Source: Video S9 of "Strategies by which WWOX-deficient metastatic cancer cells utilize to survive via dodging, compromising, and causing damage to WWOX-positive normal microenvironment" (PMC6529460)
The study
The authors place cells lacking the tumour suppressor protein WWOX opposite cells that have it, with a gap between them, and film how the two populations move and behave in coculture.

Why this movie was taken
It is a coculture of Wwox knockout (-/-) and wild-type (+/+) mouse embryonic fibroblasts (MEF), seeded in the two reservoirs of an ibidi culture-insert; removing the insert leaves a cell-free gap of about 500 µm. Merged channels: a transmitted-light image plus red fluorescence. Red reports redox activity (Redox Sensor Red CC-1). The paper also used nuclear propidium iodide uptake to identify dying cells in this experiment; whether it is part of the red signal here is not stated. In a similar assay in the paper knockout cells are on the left and wild type on the right; this is probably the layout here, but the frames carry no labels. Frame interval, total duration and scale bar are not given; the paper's migration assays generally ran 24 to 48 h.

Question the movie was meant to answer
Does redox activity or survival change in either population during coculture, and if so when and on which side of the gap?

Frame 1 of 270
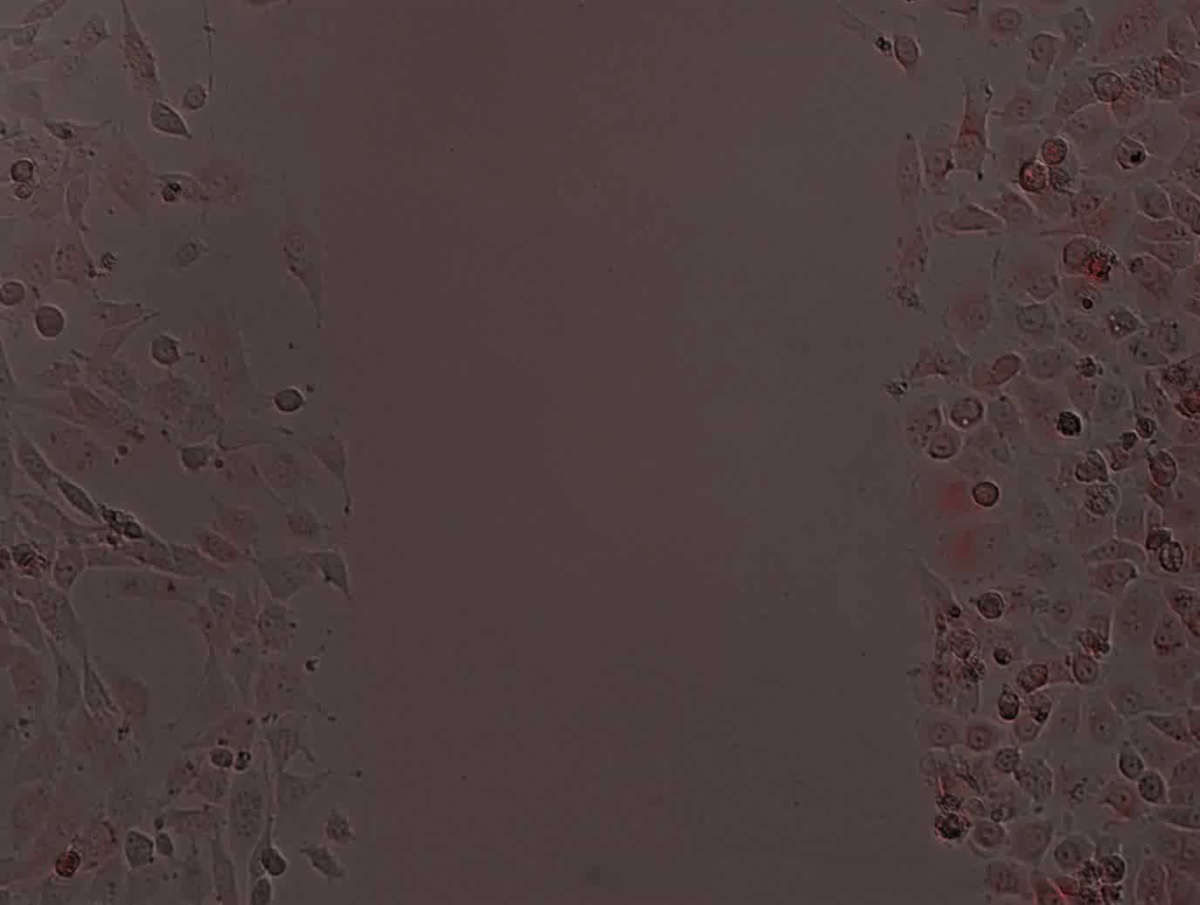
Two fibroblast populations face each other across a bare gap, and the experiment asks whether either one changes its redox state or survival as they share medium and approach each other. Fibroblasts normally spread, polarise and crawl into open space by extending actin-driven lamellipodia, so lifting the insert exposes a free edge on both sides. WWOX is an adaptor-like protein with WW domains and a dehydrogenase domain, linked in other work to stress signalling, metabolism and apoptosis. Redox Sensor Red becomes fluorescent when cells oxidise it, largely through reactive oxygen species, and can then collect in mitochondria or lysosomes.

At the start the gap is empty and both edges are still fairly straight. The probable knockout cells are sparse, spindle-shaped and loosely overlapping, with thin processes. The probable wild-type cells are denser and more polygonal, with many rounded or granular cells among them, so the populations already differ in crowding and perhaps in health. Redox signal is low overall but somewhat stronger on the wild-type side. It marks a few rounded, granular cells that are probably stressed or dying, where propidium iodide could contribute, but also the cytoplasm of two well-spread edge cells, so signal is not tied to poor health even now. In a similar assay, label present at time zero was put down to non-specific dye uptake (PMC8211909). Some smooth round cells may be in mitosis or poorly attached. This is the baseline, not yet a response to coculture.

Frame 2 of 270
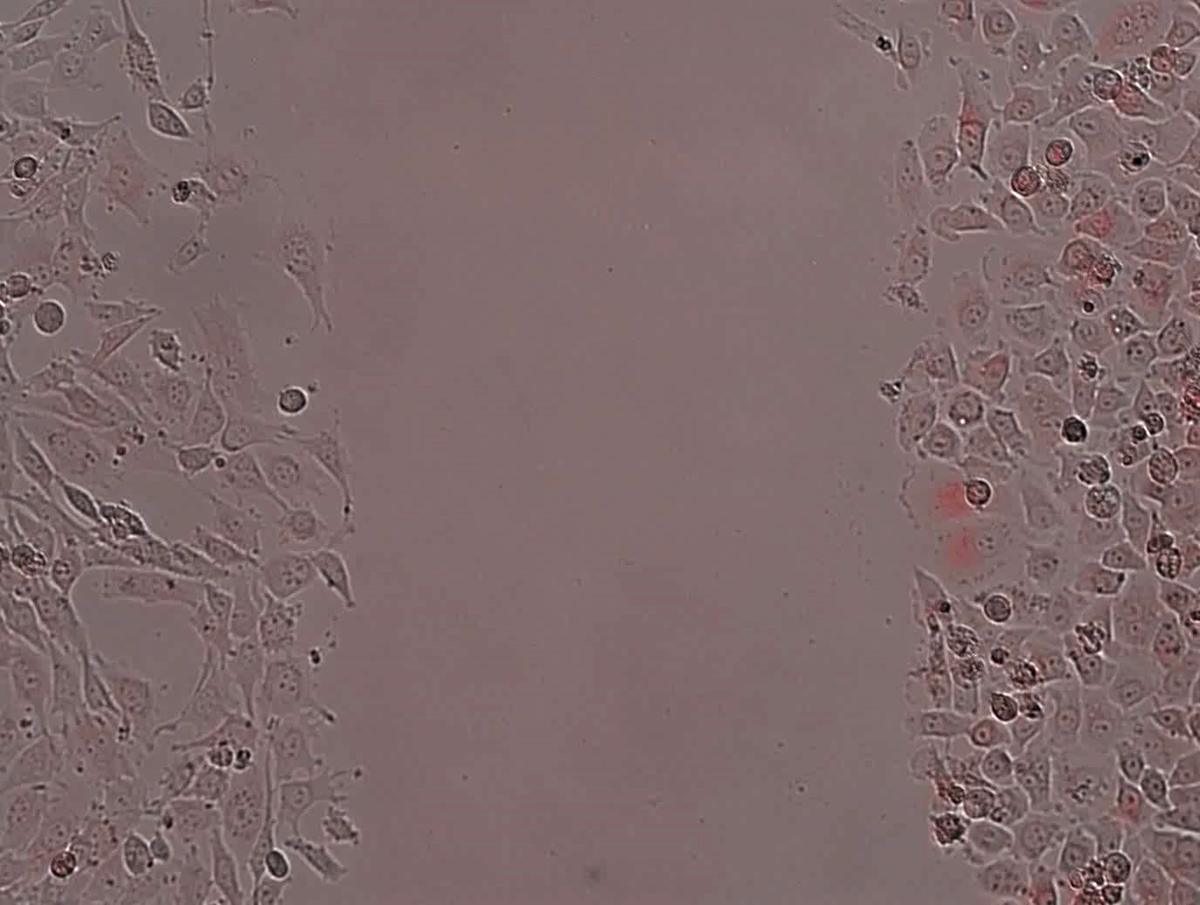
Neither population has begun a clear advance: the leading fibroblasts hold almost the same positions and the gap is still empty, so little time has probably passed. The whole field, including the cell-free gap, brightens together in transmitted light, while the redox signal itself does not rise, so this is not oxidation. The strongest redox signal now lies beside the nuclei of two well-spread wild-type edge cells, ahead of the rounded, granular ones, and is weak in most probable knockout cells. Healthy-looking attached cells thus carry the label from the outset.

The visible activity is local. Just behind the knockout edge, one rounded cell becomes irregular with short spikes. It may be re-attaching, pushing out filopodia and spreading again, though blebbing before death could look similar; later spreading or shrinkage would decide. Neighbouring round cells stay smooth, consistent with mitosis or poor attachment. Clearer contrast also reveals wide, thin lamellae on edge cells of both populations, so even the stationary-looking edges are attached and probably already probing the bare surface.

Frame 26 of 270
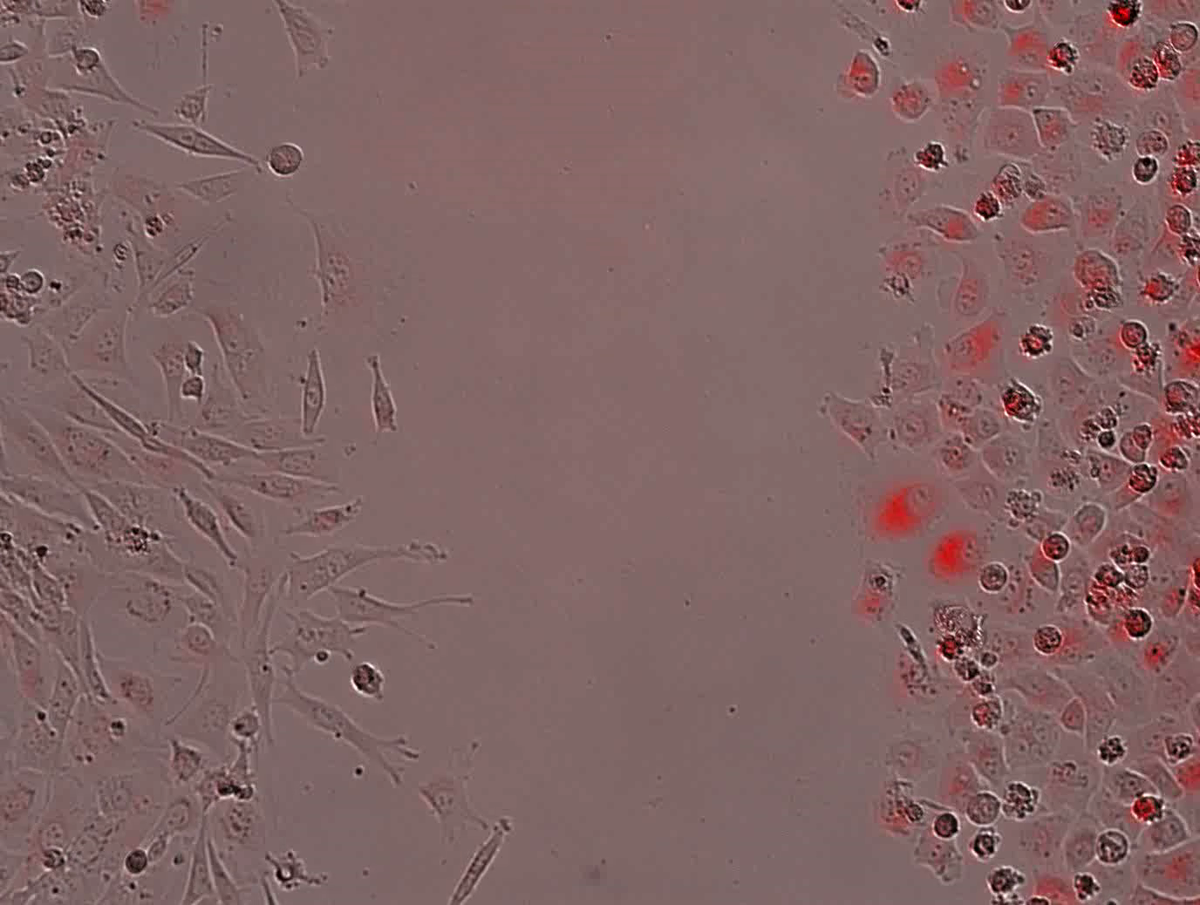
The two populations now diverge: the probable knockout fibroblasts migrate while the probable wild-type cells oxidise the redox dye. Knockout edge cells elongate, extend long protrusions and increasingly move as individuals, with leaders crossing roughly a fifth of the gap; the wild-type front stays nearly in place apart from a few protruding cells.

Redox signal climbs across the wild-type population, steeply over the first ten or so frames and more slowly after that, while most knockout cells remain dim in the same medium. This suggests greater oxidative activity, but dye loading may explain part of the early rise: in the same study's wild-type against wild-type movie, the side that starts unlabelled also gains signal over its first dozen or so frames, then levels off. The two spread edge cells that were labelled at the start become about three times brighter beside their nuclei, fitting oxidised dye in mitochondria or lysosomes rather than nuclear propidium iodide. They also show that high signal does not require rounding or crowding.

Death has begun. Near frame 12 a spread wild-type cell collapses within a single frame into a blebbed body, resembling apoptosis, and two frames later a compact dark cell deeper in the layer blebs and gains signal. A granular, fragmented cluster among the knockout cells suggests some death there too. All this precedes contact; whether diffusible signals contribute remains open.

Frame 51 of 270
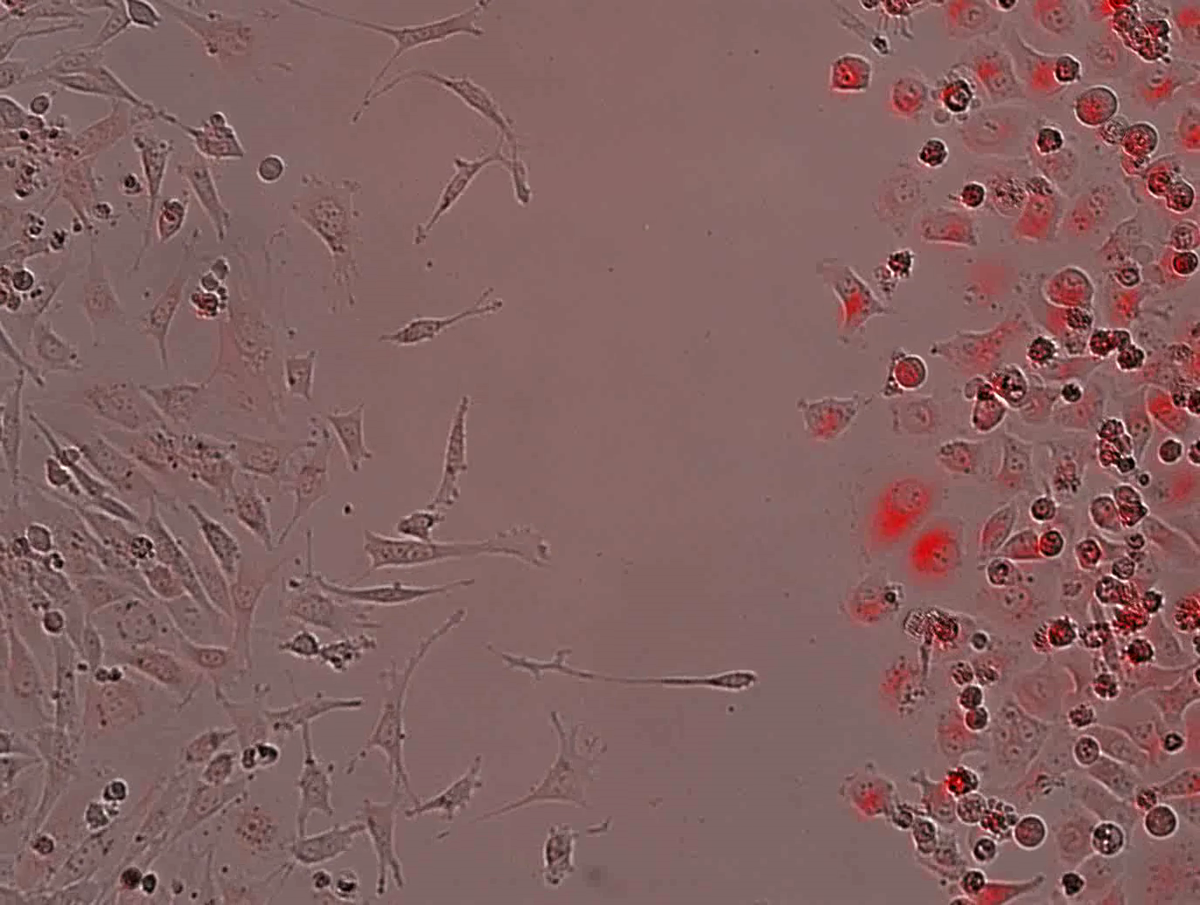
The knockout population switches further into solitary migration, while the wild-type cells stay oxidised and largely in place. Several knockout cells have left the edge as thin, separated spindles, probably with weak adhesion to their neighbours. One leader crosses most of the gap quickly, then its front stalls short of the wild-type edge while, within about three frames, it stretches a long, fork-tipped process back toward its own population. It is pulling in two directions, so its polarity is probably unsettled. This happens before visible contact, so a repellent signal from wild-type cells is possible, but isolated fibroblasts also reverse spontaneously.

Wild-type edge cells protrude only slightly. Some, weakly labelled earlier, now gain redox signal beside the nucleus while still spread, so oxidation comes before any rounding in them. The two brightest cells remain attached and alive-looking, whereas another spread cell dims. One edge cell rounds smoothly, as for mitosis or detachment, but does not divide here. A spread cell near the front instead collapses within about two frames, near frame 42, into a dark, blebbed, labelled body, resembling apoptosis, so death continues. Knockout cells remain mostly dim.

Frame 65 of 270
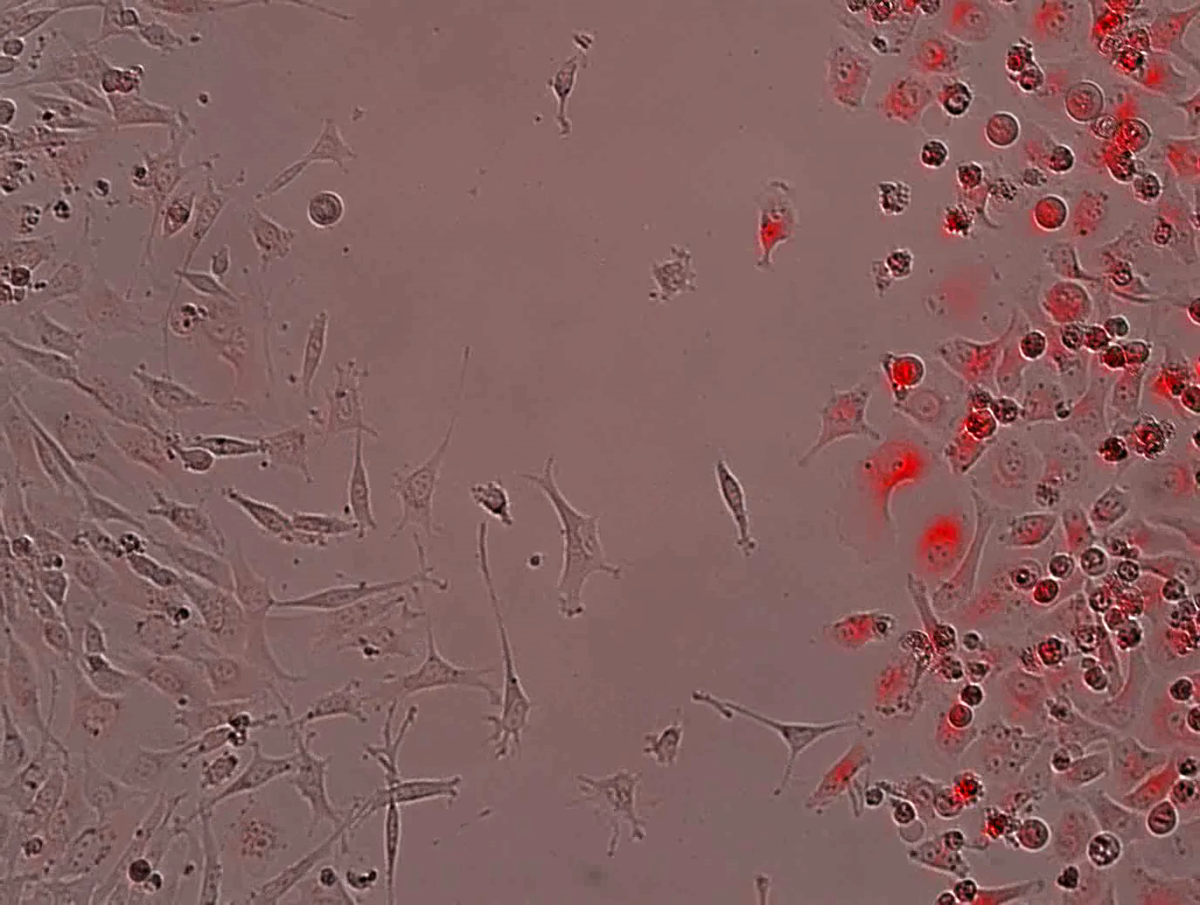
The populations now touch for the first time, and the knockout cell that does so stays dim next to oxidised wild-type cells. The knockout leader does not follow the process it had sent back: its front moves on, meets a spread, labelled wild-type edge cell by about frame 65, and its long tail quickly shortens, probably as its adhesions let go. Its two-way stretch was therefore a pause rather than a retreat. Other knockout cells also cross singly.

One wild-type cell leaves its front with strong redox signal beside its nucleus, so oxidation does not by itself prevent polarity or crawling. Another edge cell dims while still spread, showing that the signal can fall without death. Near this front, a weakly labelled spread cell collapses within a single frame into a compact, blebbed body, resembling apoptosis; visibly high redox signal need not precede death. A brighter neighbour instead rounds smoothly, as does a knockout cell, consistent with mitosis or detachment; neither has divided yet.

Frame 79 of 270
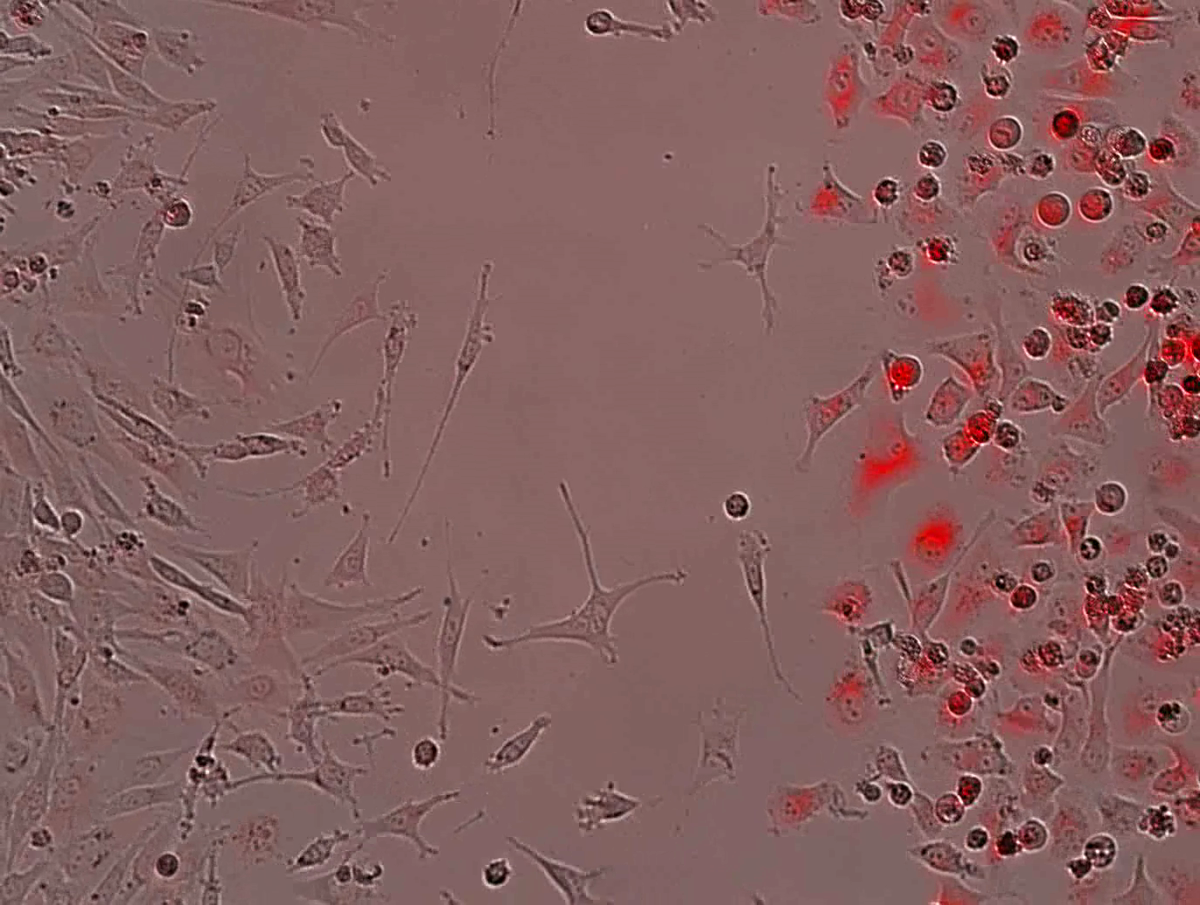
Wild-type cells now add clear cases of death from already rounded cells, and oxidation comes first in at least one. A large, dye-positive round cell becomes irregular and breaks into a blebbed cluster within about two frames, resembling apoptosis. A nearby smooth round cell shrinks, darkens and brightens without dividing, so smooth rounding there is not reliably mitosis. Its late signal could be oxidised dye or propidium iodide entering a failing cell. Another spread, labelled cell rounds up beside a cell that has stayed round throughout.

Knockout contacts multiply. The leader slides along a labelled edge cell and by about frame 74 sits in among the front cells, still dim. Another dim migrant meets the oxidised wild-type migrant at about frame 68, and that cell then moves away and crawls back to its own front. This fits contact inhibition of locomotion, in which cells stop or turn away after collision (PMC4761371), although it had already slowed. The dim cell touches it again with a thin process and does not brighten. Other knockout cells wander singly; one compact cell, which could have passed for debris, crosses beyond a branched leader before rounding up. Behind the knockout edge, two small spread cells replace a round one, probably after division.

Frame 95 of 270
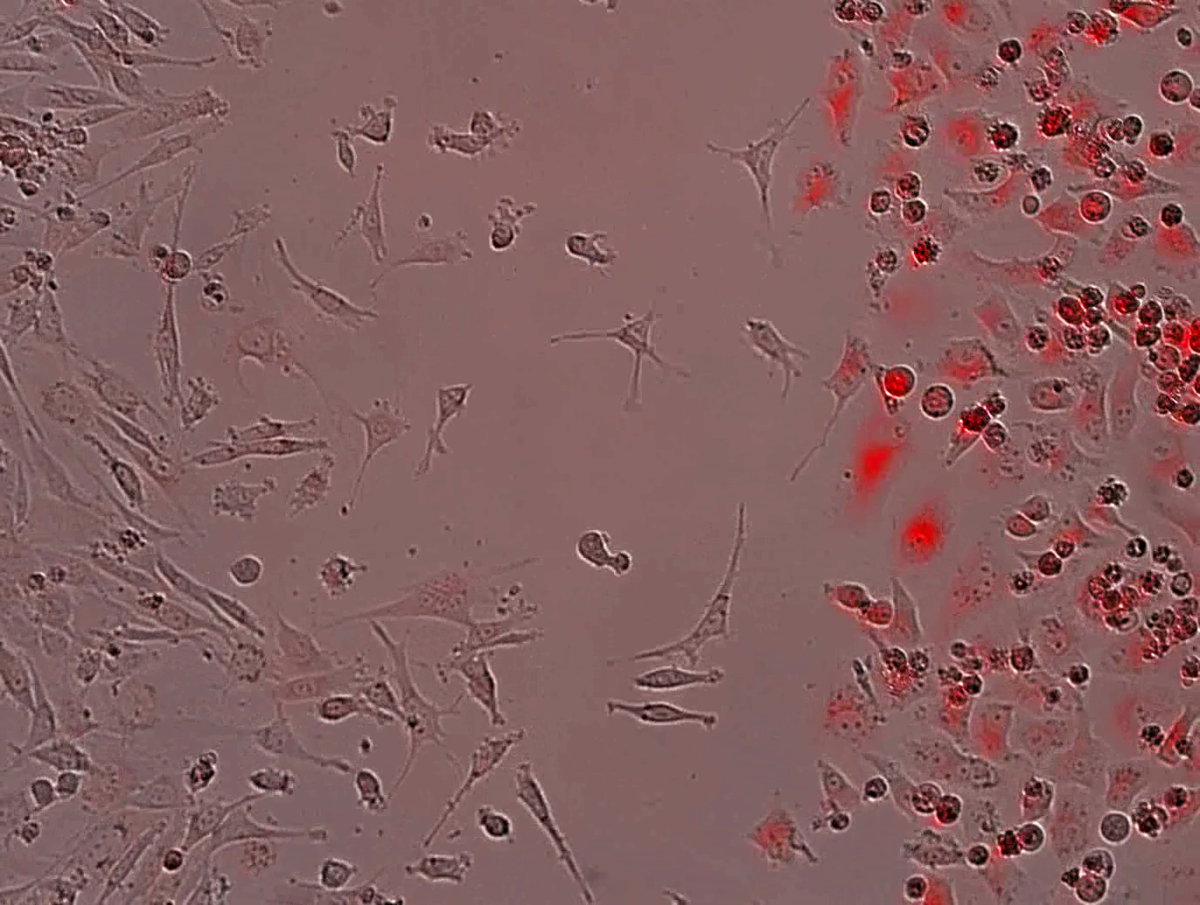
Oxidised wild-type cells meet different fates: some die, while at least one spread, labelled edge cell rounds smoothly and then becomes two adjoining bodies of similar size that keep the signal. This is probably division, so oxidation does not necessarily stop the cell cycle. The shrunken, dark, strongly labelled round cell from the last note breaks into a blebbed cluster, strengthening the case that it was dying. One of two large, labelled round cells beside it, already round for about twenty frames, breaks within a frame into about three bodies; one flattens into a spread, labelled cell within five frames while small round bodies remain. It was probably dividing, late and unevenly. Near the brightest spread cells, still attached, another edge cell contracts and rounds.

Knockout cells roam the gap singly and mostly stay dim; a few broad cells carry faint signal. The compact migrant that had rounded up probably re-spread quickly, so its rounding was not death. The branched leader moves forward, draws in its long tail, rounds and becomes unequally two-lobed: early division or a large bleb are both possible. The wild-type front hardly advances.

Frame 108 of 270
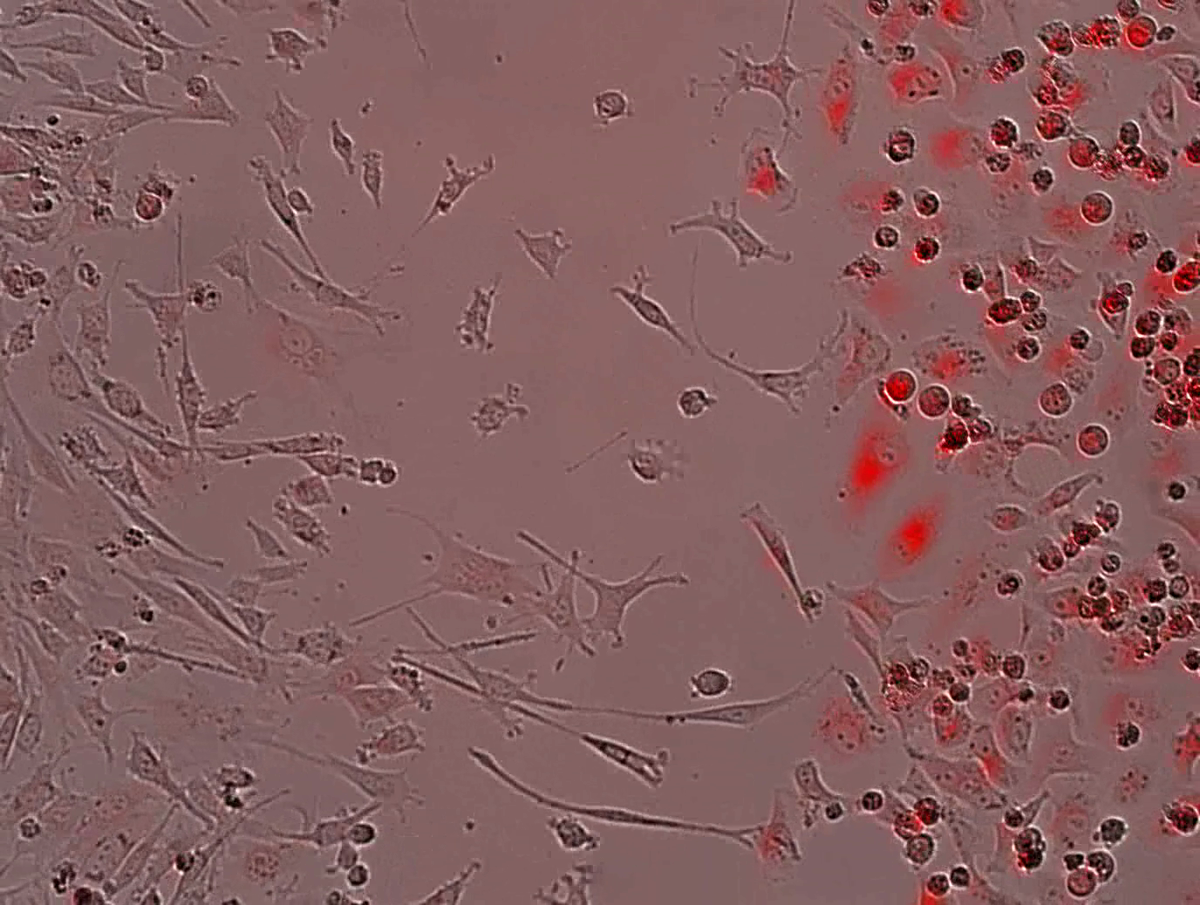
Contacts between the populations become frequent, and the knockout cells that touch the wild-type edge remain dim, so contact brings no quick rise in redox signal. One migrant touches the front, stretches, then withdraws into the gap and shortens, consistent with contact inhibition of locomotion, though chance retraction is possible. The long-tailed branched cell and a very long spindle instead keep contact, so the response is not uniform.

The two labelled bodies at the wild-type edge flatten and separate. One becomes an elongated cell extending into the gap and the other spreads behind it, strengthening the case that an oxidised cell divided into viable daughters. The two-lobed knockout cell separates into round bodies within a frame or two and these re-spread as small crawling cells, while another migrant passes through them, so it probably divided in the gap.

Deeper in the wild-type layer, two spread, labelled cells round smoothly. Several older round cells stay undivided throughout, suggesting stalled mitosis or failing attachment. The brightest edge cells remain spread, one with a dimmer nucleus, favouring cytoplasmic redox dye over propidium iodide. Overall, the wild-type front hardly advances.

